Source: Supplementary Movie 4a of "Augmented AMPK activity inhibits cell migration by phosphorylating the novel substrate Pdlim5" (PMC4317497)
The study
The authors use cultured mouse vascular smooth muscle cells to ask how raised activity of the energy-sensing kinase AMPK affects cell movement and the actin cytoskeleton, and whether Pdlim5, a scaffold protein that anchors to actin filaments, is involved.

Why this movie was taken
It follows cell shape and Pdlim5 distribution in living cells before and after an AMPK activator, AICAR (2 mM). Endogenous Pdlim5 was knocked down by siRNA and replaced with siRNA-resistant, EGFP-tagged wild-type Pdlim5. A companion movie shows cells carrying a version with serine 177 changed to alanine. Single panel, greyscale: brightness is EGFP-Pdlim5 signal. Widefield fluorescence, 60x oil objective, on collagen-coated glass, 37 °C. One image every 30 s; the methods say 10 min before to 60 min after AICAR, the caption says 60 min in total. No clock, scale bar or mark of drug addition is visible in the two frames supplied.

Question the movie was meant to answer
Do the cell edge and the EGFP-Pdlim5-labelled structures change after AICAR is added, and if so how, where and when?

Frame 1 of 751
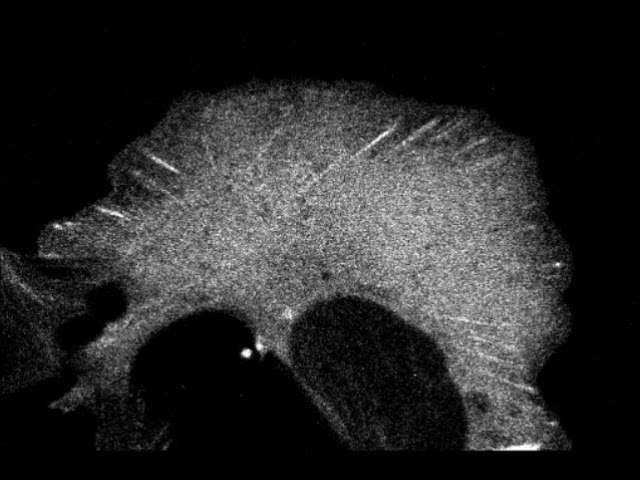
This vascular smooth muscle cell crawls and holds its shape by balancing two actin systems: branched actin pushes the thin edge outward, while contractile stress fibres, anchored to collagen through focal adhesions, pull against it. Pdlim5 is a scaffold on the contractile side; PDZ-LIM proteins of this family typically bind the actin crosslinker α-actinin through their PDZ domain. AICAR is taken up and converted to ZMP, an AMP mimic that activates AMPK. The experiment asks whether this changes Pdlim5's filament association and the cell edge, and the S177A companion tests whether serine 177, a candidate phosphorylation site, matters.

The cell is now well spread, presumably before the drug, with a broad, gently lobed lamella. EGFP-Pdlim5 marks straight streaks running inward from just behind the margin, probably the peripheral ends of stress fibres near adhesions, though neither actin nor adhesions are labelled. Much of the protein forms a diffuse cytoplasmic pool, which could exchange with the fibres. The outermost rim is dimmer, at least partly because it is thin, and shows no continuous Pdlim5 band. The dim oval is probably the nucleus, largely excluding Pdlim5; the blacker gap beside it looks cell-free. One frame cannot show whether the edge is advancing or retracting.

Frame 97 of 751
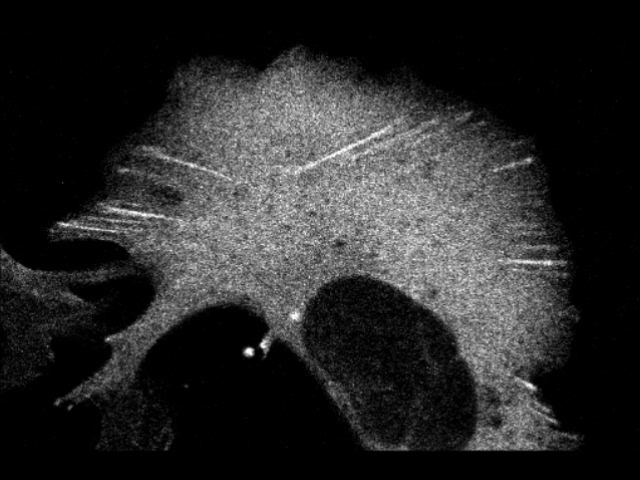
The cell is polarised and crawling. Its front protrudes steadily beyond the Pdlim5 streaks, the nucleus shifts the same way, and the flank beside the neighbouring cell retracts into concave bays between streak-tipped points. Actin polymerisation probably drives the front, while tension between adhesions shapes the flank.

Meanwhile, Pdlim5 streaks lengthen and brighten. The most prominent keeps its outer end almost fixed while its bright segment extends inward along a previously faint line that swings forward. This fits more Pdlim5 loading onto an adhesion-anchored stress fibre as it matures under tension, rather than a streak sliding inward. New streaks form along the flank away from the neighbour, while a faint one behind the front and several beside the nucleus fade, so the set is remodelling, not uniformly growing.

If playback is evenly stretched, about 8–9 minutes have passed, probably still before AICAR. Protrusion and Pdlim5 recruitment would then be baseline behaviour, not drug effects.

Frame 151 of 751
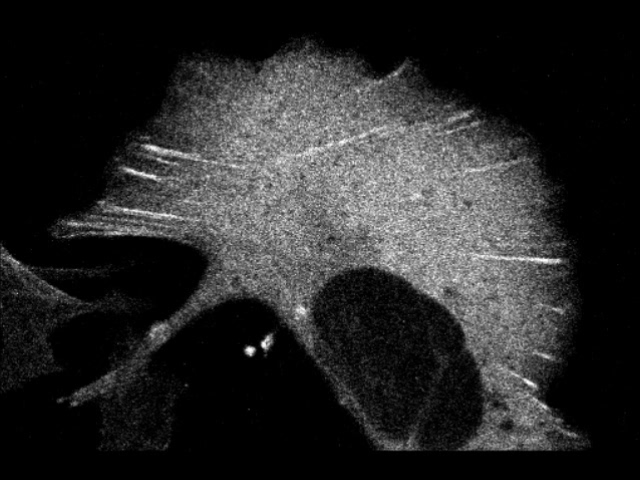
The cell is pulling in its flank beside the neighbour while its front keeps creeping forward and becomes more notched. The process separating the two bays thins and withdraws, so they merge into one deep bay, leaving faint strands that are probably retraction fibres. One pointed attachment on the trailing arm lets go and collapses into a small swelling, and the arm narrows. Contractile tension outlasting weakened adhesions would explain this.

Pdlim5 is redistributing rather than being lost. The long streak behind the front gradually dims as it swings forward, so its earlier loading was not lasting maturation. Meanwhile, short streaks thicken near the neighbour-side margin, one on the opposite flank lengthens inward, and a fine new streak runs to a pointed tip at the front. Bleaching alone cannot explain such mixed changes; fibres are probably turning over locally.

By even playback this is about 12–14 minutes, so AICAR may have arrived during the interval. Because flank retraction began earlier, none of this can yet be assigned to AMPK.

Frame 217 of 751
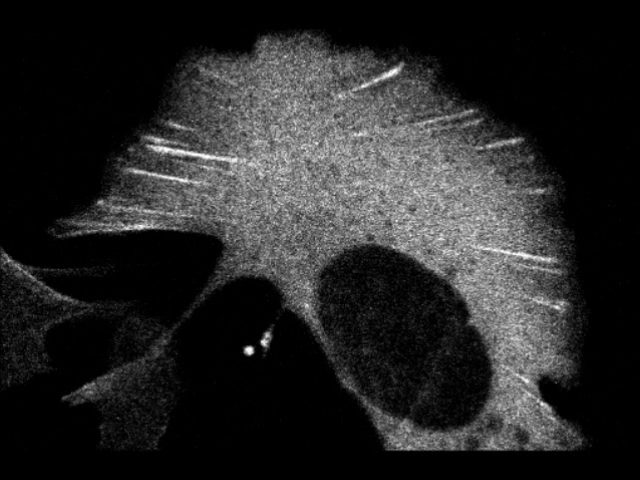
The cell is still migrating: its front fills in while its nucleus and rear move forward. New lamella grows past the pointed tip, whose fine Pdlim5 streak thickens and brightens while its outer end stays nearly fixed. This fits protrusion past a retained adhesion as the attached actin bundle recruits Pdlim5. The nucleus advances gradually and its side indentation deepens, perhaps from cytoskeletal forces. Behind it, both bays push inward and the trailing arm thins, losing its swelling, consistent with continued rear contraction.

Pdlim5 continues to exchange locally. The inner half of the long streak behind the front disappears, while streaks brighten on both sides of the lamella. Near the rear of the flank away from the neighbour, streaks dim where a sharp notch opens.

By even playback this is about 17–20 minutes, probably after AICAR. Yet protrusion continues, without general streak loss or abrupt retraction; drug uptake and conversion to ZMP may delay any response.

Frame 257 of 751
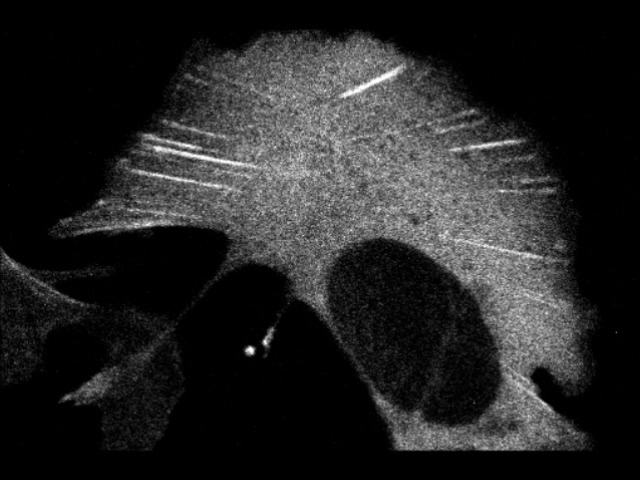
Along both flanks, the contractile system is probably extending inward from retained adhesions. Several Pdlim5 streaks lengthen towards the cell centre while their outer ends stay nearly fixed, and the front streak grows brighter and thicker. Paired streaks also strengthen at the flank away from the neighbour. Pdlim5 loading onto existing actin bundles, bundle assembly, or both would fit. Beside the nucleus, the long streak shifts inward and loses its outer end while a shorter one fades, probably from local adhesion or fibre turnover.

Protrusion persists: the front margin fills out, and a lobe near the rear notch spreads and curls around it. Both bays push further in behind the nucleus, which keeps creeping forward. Its side indentation smooths while an internal fold remains, so the earlier deepening was temporary.

At about 20–24 minutes by even playback, streak extension is more widespread, but without an edge collapse. An AICAR effect is possible, not established.

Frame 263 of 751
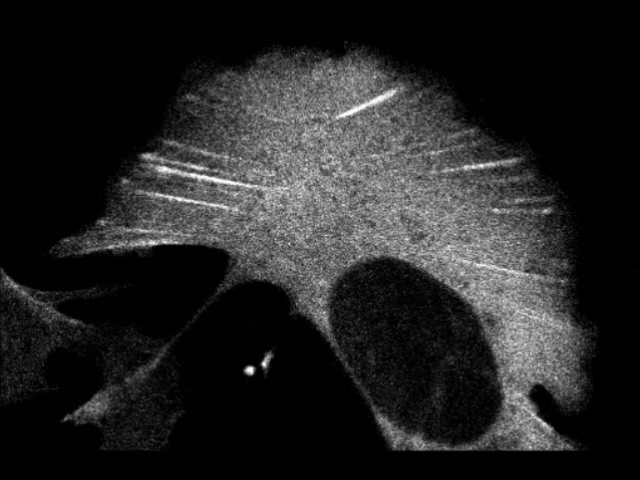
The cell keeps its spread front and its set of Pdlim5 streaks; there is no abrupt collapse. The whole field, including the debris in the bay, jumps together in one step, so that displacement belongs to the stage or sample, not to migration.

Measured against the debris, real changes are local. The main streak on the neighbour-side flank and one on the opposite flank reach further inward while their outer ends hold, consistent with more Pdlim5 loading along anchored actin bundles. Along the front streak, label also extends inward while the outer tip dims, perhaps as its anchorage is remodelled. The fine strand linking the cell to the debris is no longer seen, so it may have detached, and the nuclear fold has faded; a focus change could explain either.

The front had almost reached the limit of the recorded field and the jump brings it back, so recentring is the likeliest cause. The bay, nucleus and front shift across it no further than in one or two ordinary 30 s steps, which leaves little room for unrecorded time. At about 22 minutes, a ten-minute baseline would put AICAR well before this point, but nothing here marks its arrival.

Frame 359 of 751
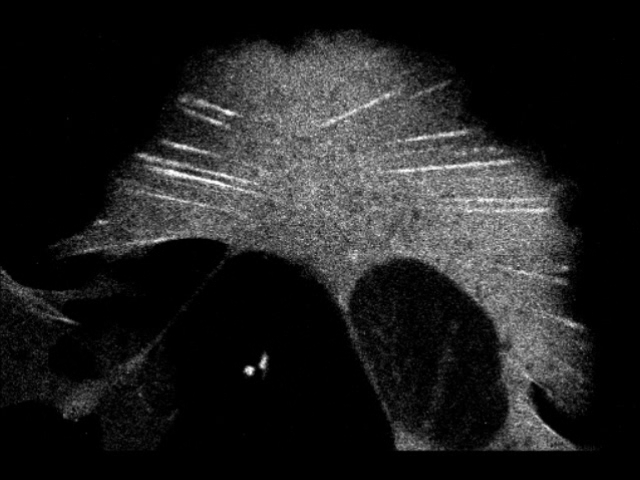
The cell is still migrating, and it is building new Pdlim5-bearing bundles nearer its front while older ones behind lose label. On the neighbour-side shoulder, two small spots beside the margin lengthen inward into a parallel pair, their outer ends almost fixed; another streak appears across the front. In other cells, radial stress fibres grow inward from adhesions by actin polymerisation, joined by α-actinin crosslinking. That would fit here, though Pdlim5 loading onto existing bundles would look similar.

On the opposite flank, the main streak and the pair behind it also extend inward. Meanwhile the front streak lengthens but thins, older neighbour-side streaks weaken, and the long one beside the nucleus loses its inner part, leaving short pieces near the edge.

The front advances gradually beyond these streaks. At the rear, the bay deepens and the trailing arm narrows to a thread, while the nucleus shifts away from the neighbour, consistent with rear contraction. There is no edge collapse or general fibre loss; if AICAR is already present, it has not stopped protrusion.

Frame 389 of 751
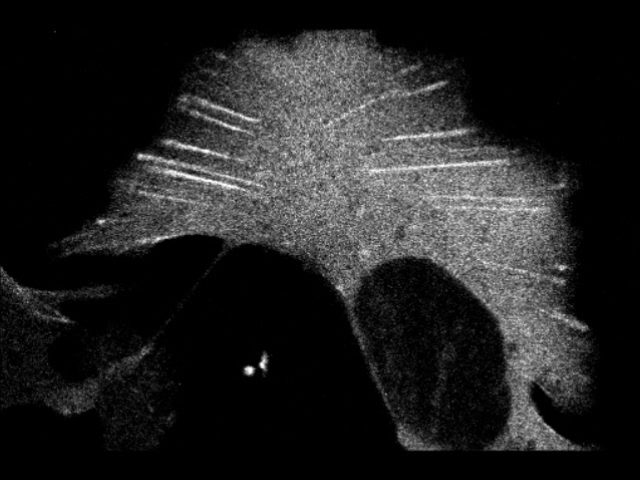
The cell keeps building its contractile system from the sides inward as its front advances. On the neighbour-side shoulder, the young parallel pair lengthens steadily towards the cell centre while its outer ends stay almost fixed, and two streaks on the opposite flank also reach further in. This supports growth from retained adhesions, by actin assembly or Pdlim5 loading. The pair nearer the nucleus on that flank extends inward but dims, so length and Pdlim5 density do not change together.

Label also moves to newer sites: the old front streak weakens while the one just outside it brightens, and fine streaks emerge still further forward. New adhesions probably form there as lamella passes older ones. The front margin now reaches the recorded field's limit, hiding further advance there.

The bay creeps forward and the nucleus shifts slightly away from the neighbour. At about 32 minutes, some twenty minutes after AICAR if the baseline lasted ten, this cell has neither lost its fibres nor stopped protruding.

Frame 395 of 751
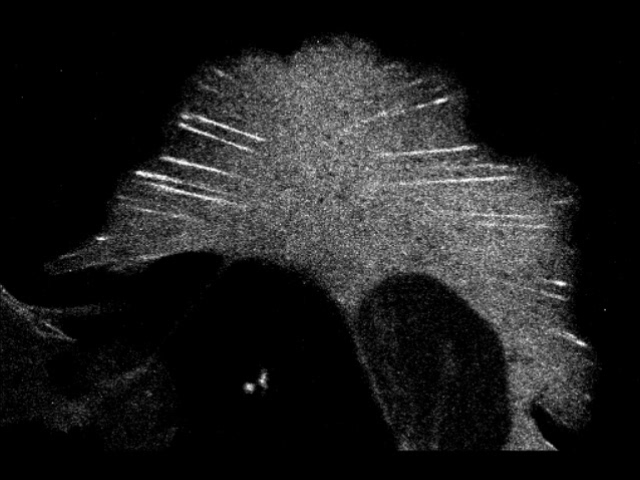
The cell has probably not changed its behaviour here; what changes is which layer of it we see. Cell, neighbour and debris jump together, so the displacement is not migration. Relative to the debris, the nucleus, bay and most streak ends stay put.

Focus has probably moved closer to the glass: the Pdlim5 streaks sharpen at their outer ends, small spots by the margin brighten, and the inner ends of several streaks fade, as do the strand to the neighbour and the neighbour itself. That would fit bundles anchored at basal adhesions and tilting upward toward the cell centre, as dorsal stress fibres do in other cells. The apparent brightening should therefore not be read as Pdlim5 recruitment, nor the shorter inner ends as disassembly.

The front margin, cut off by the field limit just before, is back within view and still broadly spread and scalloped. As at the earlier jump, the shift follows the cell's own advance, so recentring with refocusing is a likelier cause than AICAR addition.

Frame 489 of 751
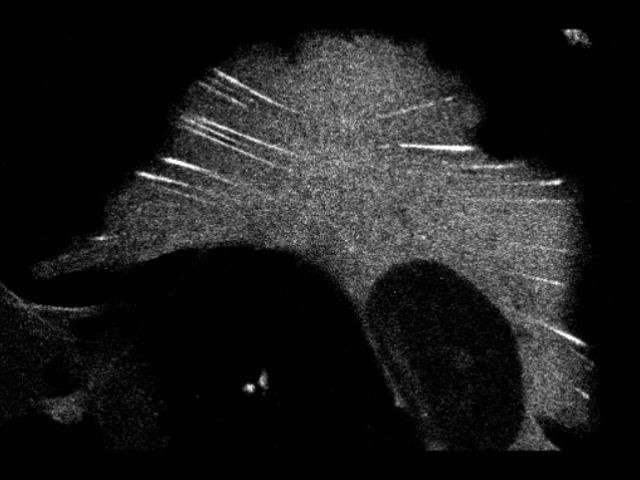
The cell keeps replacing its contractile bundles as it migrates: Pdlim5 gathers on bundles nearer the advancing edge and leaves older ones. On the neighbour-side shoulder, short forward streaks lengthen into long lines and the pair behind them reaches further inward, outer ends nearly fixed, while streaks behind dim. On the opposite flank, a long streak gradually fades away as new ones form closer to the margin.

One streak there, ending at a deepening notch, thickens and brightens while its outer end holds and its inner part fades. A front lobe bulges past that end, so the notch reflects at least partly unequal protrusion; tension on a retained adhesion, with Pdlim5 recruited or bundles merging, probably contributes. The streak ahead weakens, arguing against a uniform focus effect.

The nucleus advances and shifts away from the neighbour. By even playback this is roughly 39–46 minutes, so AICAR is probably present, yet neither general fibre loss nor edge collapse follows. The turnover resembles earlier behaviour and cannot be assigned to AMPK.

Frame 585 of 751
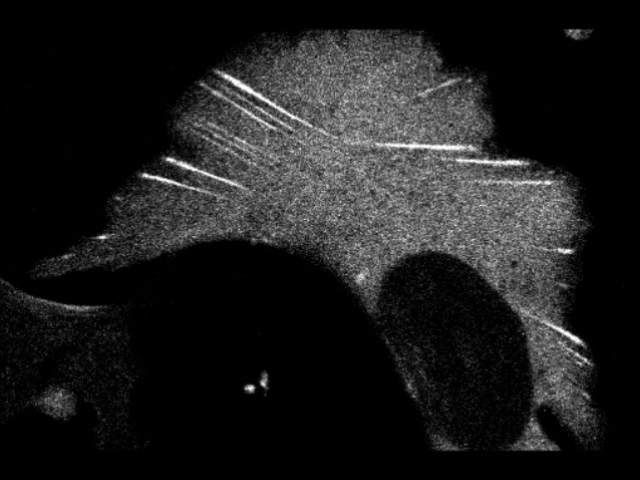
The cell is reinforcing a few contractile bundles while dismantling others between them. On the neighbour-side shoulder the foremost Pdlim5 streaks lengthen inward. The streak at the opposite notch extends to meet them, its outer end almost fixed, so label now nearly spans the front. In other cells, adhesion-anchored fibres can join into longer contractile bundles. That may be starting here, but only a myosin or actin label could show a shared, tensed fibre.

Just behind the notch, one streak strengthens; the next loses its bright tip, becoming long and even, as if label spread along its bundle. Ahead, an old streak fades and another forms nearer the advancing edge. On the shoulder, however, the middle group dims while the pair behind it lengthens, so my front-replaces-rear description was too simple: turnover is bundle by bundle.

The nucleus and bay creep forward. At roughly 47–54 minutes by even playback, long bundles are prominent, which AMPK might favour, but this began gradually and protrusion persists.

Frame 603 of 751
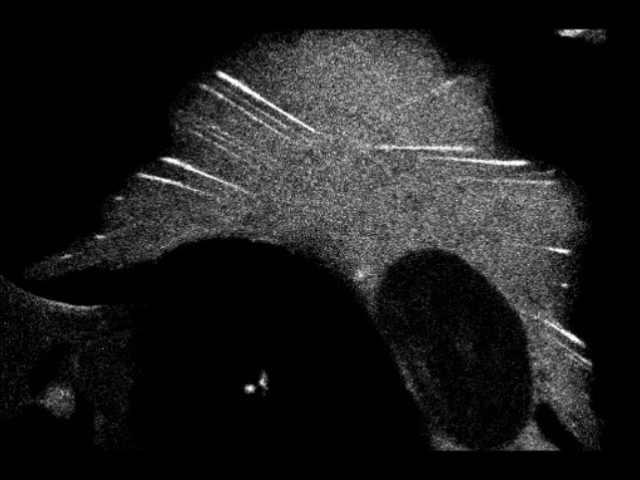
The cell exchanges Pdlim5 between neighbouring bundles within about a minute and a half, without reshaping its body. The streak at the notch dims along much of its length with its outer end in place, and the foremost shoulder streak facing it draws back slightly at its inner end. Label between the two was already faint and patchy and hardly changes, so this short interval neither supports nor excludes their joining into one long fibre; Pdlim5 could thin out while actin still bridges them.

The next streak behind extends inward step by step while its outer tip stays bright and nearly fixed, consistent with continued loading or bundle assembly from a retained adhesion. Behind it the older streak weakens, while a short new one appears outside its tip. Beside the nucleus the main streak shortens from its inner end as its partner lengthens.

Lamella creeps into the notch, past the dimming tip, perhaps because local tension has eased. The bay and nucleus barely move, and no cell-wide response appears that could be assigned to AMPK.

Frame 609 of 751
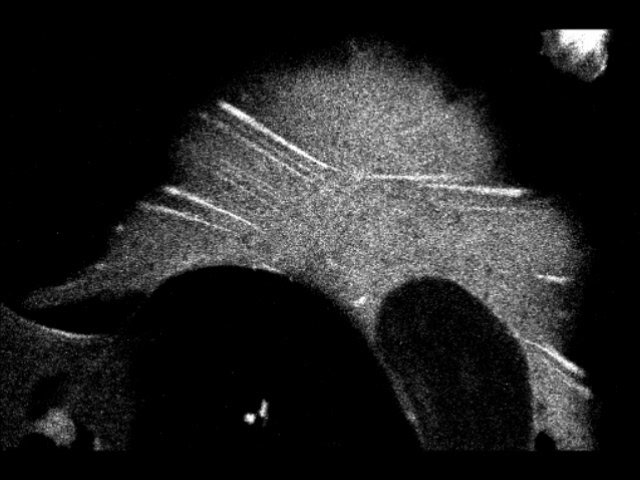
The cell is probably keeping the same contractile architecture; most of what changes is how we see it. Cell, debris and neighbour are displaced together in one jump, and relative to the debris the bay, nucleus and outer streak ends barely move.

Focus has probably risen away from the glass, the reverse of the second jump. The Pdlim5 streaks look broader and softer, and small spots beside the margin and on the trailing arm fade, while label beside the nucleus and along the bay edge sharpens. The foremost shoulder streak and the one facing it now reach further inward, narrowing the gap between them. This fits bundles rising from basal adhesions, so neither the longer inner ends nor the drop in crisp streaks need mean that Pdlim5 has moved.

The front, previously cut off by the field limit, is broad and still spread. As at the second jump, the shift brings it back into view, so recentring is a likelier cause than AICAR addition. The wider view also uncovers more of a much brighter cell lying off the front on the side away from the first neighbour.

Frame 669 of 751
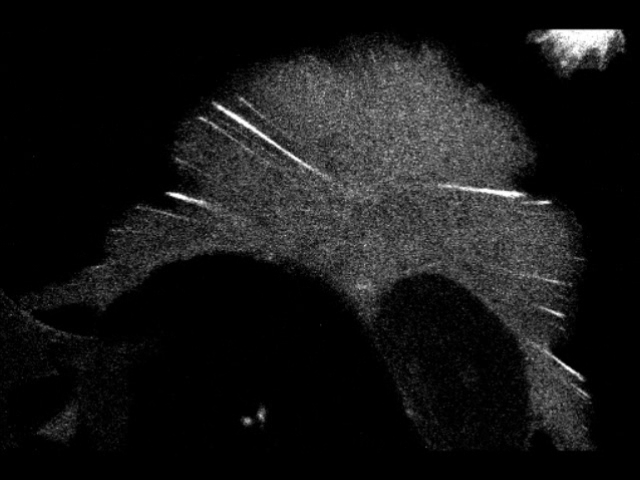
The cell briefly connects its foremost bundles across the lamella, then loses that Pdlim5 link as its front spreads. The two strands from the notch converge into one, and for about two minutes faint label runs on to the shoulder streak. A gap then opens near the meeting point, and the inner segment arches and fades. The pair meet at an angle instead of straightening, so if actin joined them, something else, perhaps rearward pull from the central network, was sharing the load. The final step is exaggerated by focus probably dropping towards the glass, but separation began earlier.

Outer ends stay nearly fixed while the lobe ahead of the notch bulges steadily past them, consistent with protrusion over retained adhesions. New short streaks appear ahead of the shoulder bundle, beside the notch and along that flank, while the middle shoulder group weakens. The bay eats forward and sideways into the arm; the nucleus barely moves.

At about 56 minutes, conspicuous Pdlim5 streak has fallen by roughly a fifth over this interval. After a long rise and plateau this is net loss, not only exchange between bundles, although focus makes its size uncertain. Protrusion continues, so the loss is not part of a general stop; AMPK, altered tension or ordinary cycling could each cause it.

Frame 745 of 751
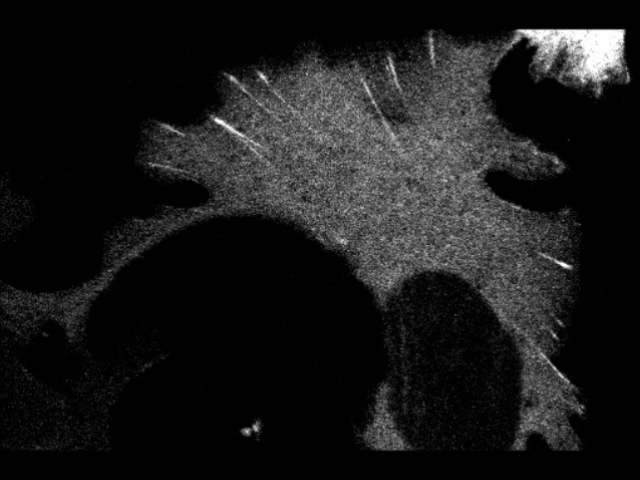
The cell pulls its rear forward while its front keeps pushing out unevenly. The rear bay advances about twice as fast as in the previous interval and narrows the trailing arm; far more area is withdrawn there than at any other edge, probably by contraction against weakened rear adhesions.

At the notch, a gap opens within about a minute between the lobe and the Pdlim5 bundle and rounds into a cleft; the bundle then dims, loses its outer end and bows along the cleft's edge. Failing adhesion under tension, or locally weakened protrusion, would explain this. A second cleft opens behind the shoulder. Both deepen partly because the lobes beside them advance: the shoulder margin, the lobe's tip and the front corner towards the bright neighbour all extend. The hollow facing that neighbour therefore forms mostly where the margin lags, with only a slight late pullback.

Pdlim5 also changes sites. The long shoulder streak shortens from its inner end and fades, while short radial streaks form ahead, along the front and in the shoulder lobe, lengthening inward. Total streak continues to fall.

At about 62 minutes, persistent protrusion argues against a cell-wide late shutdown of branched actin by AMPK, though the clefts could be local failures. The S177A cell forms no such clefts, but one cell each cannot assign the cause.

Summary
A migrating smooth muscle cell balances actin-driven protrusion at its front against contractile bundles anchored to collagen. Pdlim5, a scaffold on such bundles, exchanges with a large diffuse pool. Times assume one image every 30 s, so the movie spans about 62 min.

At 0–18 min the cell pushed out a broad lamella, moved its nucleus forward and pulled in its rear bays. From about 6 to 30 min (frames 73–359), conspicuous Pdlim5 streak roughly tripled in total length as streaks extended inward along both flanks from nearly fixed outer ends, consistent with growth or loading of adhesion-anchored bundles. It then held to about 49 min (frame 585) while label moved bundle by bundle. From about 50 to 60 min it fell by about half, as the foremost bundles linked across the lamella for some two minutes and separated (by frame 669). By 62 min (frame 745) two narrow clefts had opened, the long streaks had shortened, short radial streaks lay along the front, and the rear bay was advancing quickly. Actin, adhesions and myosin were not labelled, so their roles are inferred.

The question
Partly. The cell edge and Pdlim5 streaks clearly change, but the movie does not establish AICAR as the cause. Streaks accumulate gradually (frames 73–359), become long and transverse (585–645), then decline, with radial ones forming at the front (745). The front protrudes throughout; late withdrawal is mainly at the rear bay, plus the two clefts. No step marks drug arrival. The jumps at frames 263, 395, 609 and 709 bring the front back into view and are probably recentring. The streak rise was under way by about 7 min, before AICAR if the baseline lasted 10 min.

The S177A cell differs: a few faint streaks at the start soon fade, and a smooth lamella protrudes with no long bundles or clefts. But it is streak-poor from its first image, so the contrast is not purely a drug response, and this is one cell each without vehicle. A serine-177 role fits reports that AMPK phosphorylates this site and restrains Rac1–Arp2/3-dependent migration (PMC8342753), and AMPK–VASP signalling supports contractile fibres in osteosarcoma cells (PMC7109629). Streak accumulation is compatible with an AMPK effect; loss of front protrusion is not seen.

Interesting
First, streaks extend inward from nearly fixed outer ends, yet length and brightness change independently. Pdlim5 loading may therefore be separate from bundle assembly. The pattern is clear; the mechanism is uncertain. Co-imaging actin, paxillin and Pdlim5, with photobleaching along single bundles, would test it.

Second, opposing bundles met at an angle, shared faint label for about two minutes, then lost it (frames 621–669). This could be a failed fusion into a transverse fibre, or Pdlim5 leaving a persisting actin link. Confidence is low, because focus altered the gap. Confocal stacks with actin and myosin markers, plus laser cutting, would distinguish these.

Third, the rear bay speeds up while Pdlim5 streaks decline and the front still protrudes (frames 669–745). Weakened adhesion could lower fibre tension, shed Pdlim5 and free the rear together. The timing coincides; the causal link is a guess. Imaging paxillin and traction force with Pdlim5, with and without AICAR and in several S177A cells, would test it.

